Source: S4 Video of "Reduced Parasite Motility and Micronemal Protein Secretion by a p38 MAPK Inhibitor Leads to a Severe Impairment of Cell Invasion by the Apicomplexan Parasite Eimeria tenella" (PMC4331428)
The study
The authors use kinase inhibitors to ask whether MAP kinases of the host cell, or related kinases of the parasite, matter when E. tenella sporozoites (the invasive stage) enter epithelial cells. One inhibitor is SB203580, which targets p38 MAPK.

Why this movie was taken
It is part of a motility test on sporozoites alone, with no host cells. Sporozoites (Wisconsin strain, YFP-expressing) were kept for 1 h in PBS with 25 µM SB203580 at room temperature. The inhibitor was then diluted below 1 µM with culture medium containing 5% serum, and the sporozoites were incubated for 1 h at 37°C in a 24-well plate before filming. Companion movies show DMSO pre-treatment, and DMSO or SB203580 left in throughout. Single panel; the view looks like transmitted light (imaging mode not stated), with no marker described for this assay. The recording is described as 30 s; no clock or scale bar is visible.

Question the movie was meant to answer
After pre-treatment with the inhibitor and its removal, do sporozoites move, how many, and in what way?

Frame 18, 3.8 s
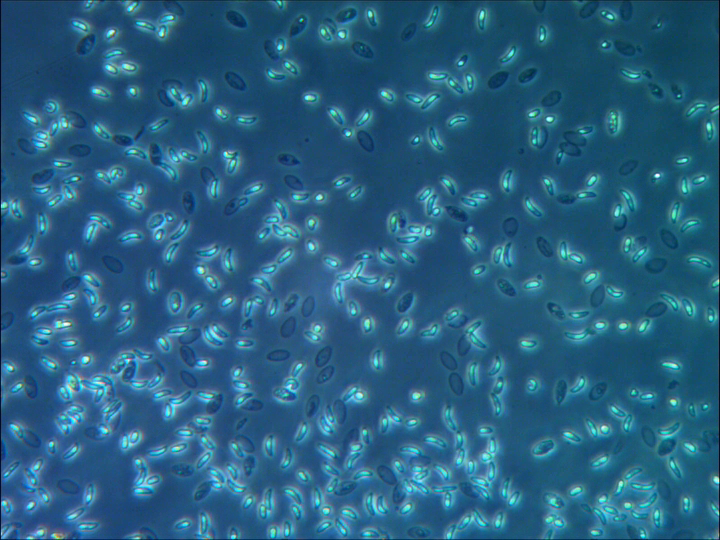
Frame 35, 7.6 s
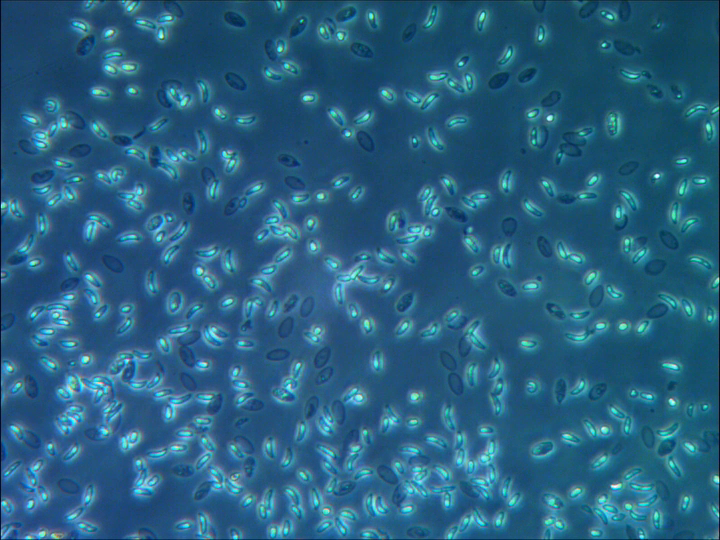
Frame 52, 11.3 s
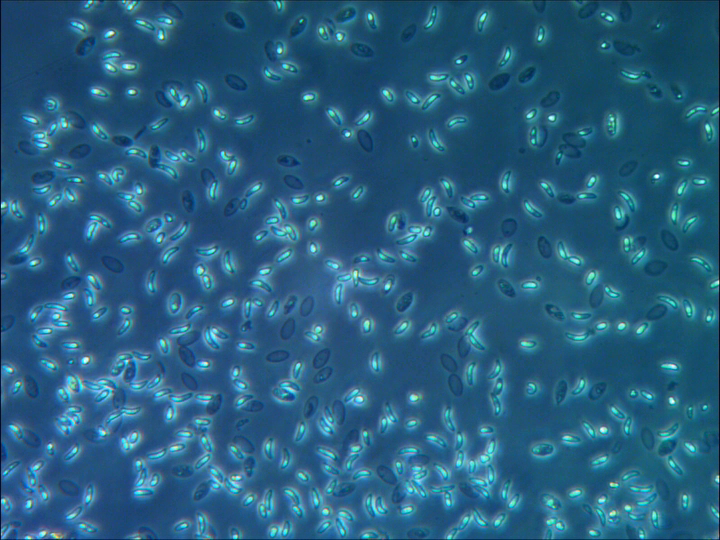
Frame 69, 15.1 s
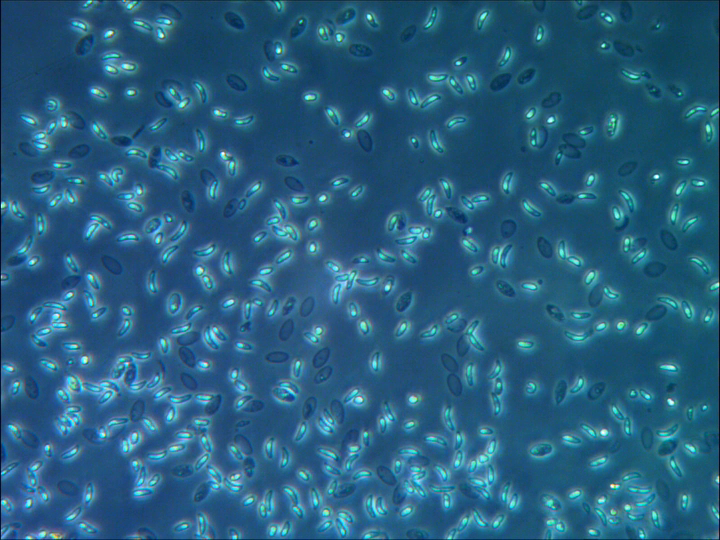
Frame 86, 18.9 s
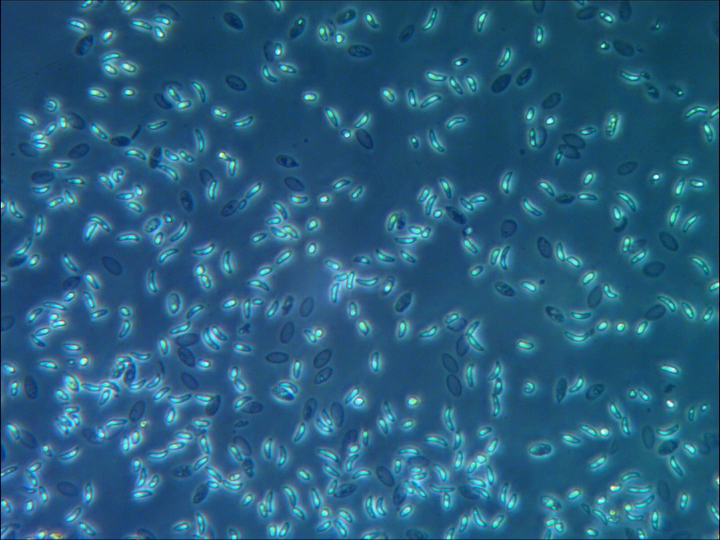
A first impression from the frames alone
One treated sporozoite travels about two body lengths with a pause, while nearly all others stay still. Seen: one cell leaves its chain at about 9.5 s, nearly halts around 12 s, then advances again along a curved path, while its neighbours hold position. Inference: this is active gliding. If the body is about 10 µm long (no scale bar), the speed is a few µm per second, not a slow crawl. One fast cell among several hundred still ones suggests an all-or-none threshold, such as adhesin secretion or motor activation, more than a uniformly weakened motor. With only one cell this remains a hypothesis, and a low natural rate would look the same.

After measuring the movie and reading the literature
One parasite glides, pauses, then stands up
After the inhibitor was washed out, one parasite out of roughly 360 slid about two body lengths in bursts, moving together with a dark oval, then tipped up on its end; a few untreated parasites do similar things, so the event does not show an on/off effect of the drug.

The question was whether one sporozoite, after SB203580 had been washed out, really travels in a stop-and-go way among still neighbours, and whether that says how the drug works. What cannot be tested comes first: no motor-inhibitor or killed-cell control, no scale bar, one field per condition.

The travel is real: 1 glider of about 364 bright cells. After drift removal it swings out from beside a neighbour at about frame 43 and moves, tip first on a curved path, about 40 px or 1.8 body lengths in about 5 s. It goes in bursts, with tip speeds of 19, 4, 13, 3 and 15 px/s. The near-halt at frames 53-57 is not frozen video. At frame 70 the cell tips up on end and stays. A dark oval at its rear moves with it, with correlated steps (0.74), but keeps drifting for about 1 s after the cell tips up. Joint movement is seen; towing is not proven.

A few cells do this without drug. In a classification with labels hidden, though I had seen some events before, gliders numbered 1 of about 364 here, 5 of 426 in DMSO, 0 of 380 with inhibitor left in, and 4-5 of 327 after DMSO pre-treatment. One DMSO cell moves, waits, bursts and stops; one pre-treatment control slows and then advances. So a rare moving cell among still ones is normal in these movies. It cannot support an all-or-none action, least of all an hour after drug removal. Nor can one cell rule that action out. Glider counts here do not differ significantly from any other movie.

The paper counts motile sporozoites and reports about 98% of DMSO after washout and about 44% with drug. The passages read give no speeds or pauses, and normalising hides how few cells move. Pauses and upright twirling are described in Toxoplasma, and pausing gliders in Babesia, in a paper that lists Eimeria sporozoites as known gliders.

A loose end goes the other way from full recovery. Counting flips and turns, this field has 3 movers against 12 in the DMSO pre-treatment field (p = 0.016, uncorrected), and the automatic count agrees at six of seven thresholds. Fig 4B shows MIC1, MIC2 and MIC5 secretion still about 10-30% below DMSO after washout, although the text says it was restored. With one more crowded field, this is a hint of patchy recovery only; raw counts from the six experiments would settle it.

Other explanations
1. All-or-none block of adhesin release or motor (about 4%). For: 1 moving cell among about 360; some secretion is still reduced after washout (Fig 4B). Against: only 5/426 and 4-5/327 cells glide in DMSO movies. Not testable with 1 cell.

2. Passive displacement by flow, drift, or push from the dark oval or a neighbour (about 6%). For: the oval touches the cell's rear, moves with it, and keeps moving about 1 s after it tips up, so which one drives is not proven. Against: tip-led turning path, still neighbours, and continued independent flip upright.

3. Pause made by compression or repeated frames (about 1%). Against: no duplicates, residual motion above still boxes.

4. Incomplete recovery after washout, so unusually few movers (about 12%; compatible with the best explanation). For: 3/364 against 12/327 moving in S3, p = 0.016 uncorrected; the automatic peak count gives p = 0.005-0.043 at six thresholds (0.093 at the seventh); Fig 4B shows secretion still about 10-30% below DMSO for MIC1, 2 and 5 after washout. Against: gliders alone p = 0.11 (0.19 if S3 has 4); not different from S1 at six of seven thresholds; one field each; more crowding and dark ovals here; Fig 3B mean about 98%.

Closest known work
Nearest opened:

PMC3906025 (Leung 2014): Toxoplasma tachyzoites; helical gliding ending in a flip and upright twirling on glass; pauses between units of movement in 3D. Same: bursts, pauses, upright posture. Differs: species, stage, mean 0.58 µm/s in Matrigel.

PMC3323635: Babesia merozoites 'paused and moved with variable velocity'; states that gliding is reported in Eimeria sporozoites and cites a 1962 E. acervulina motion picture (not read).

PMC4331428 (source): same movie; counts only.

PMC10460027: measures Toxoplasma motility, not Eimeria.

Not opened, abstracts only: PMC12884444 and PMC11631758.

Left as new: only the frame-by-frame description of one E. tenella sporozoite; no new behaviour.

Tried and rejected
A standard-deviation map was dominated by drift; replaced by drift-corrected lagged differences, which rank the known glider first. Automatic tip segmentation lost the cell at frames 61-66 and automatic oval segmentation jumped between objects; eye-read tips and a windowed oval track used instead. An earlier by-eye speed of 15 px/s for one S3 glider was too high; every-frame reading gives about 11 px/s. My earlier statement that the oval stops when the cell tips up was wrong: it drifts on for about 1 s. Glider counts here do not differ significantly from S1, S2 or S3 (p = 0.23, 0.49, 0.11), and S2 against S1 is p = 0.064, so these movies alone do not prove the drug effect. All-or-none versus graded speed: not testable.

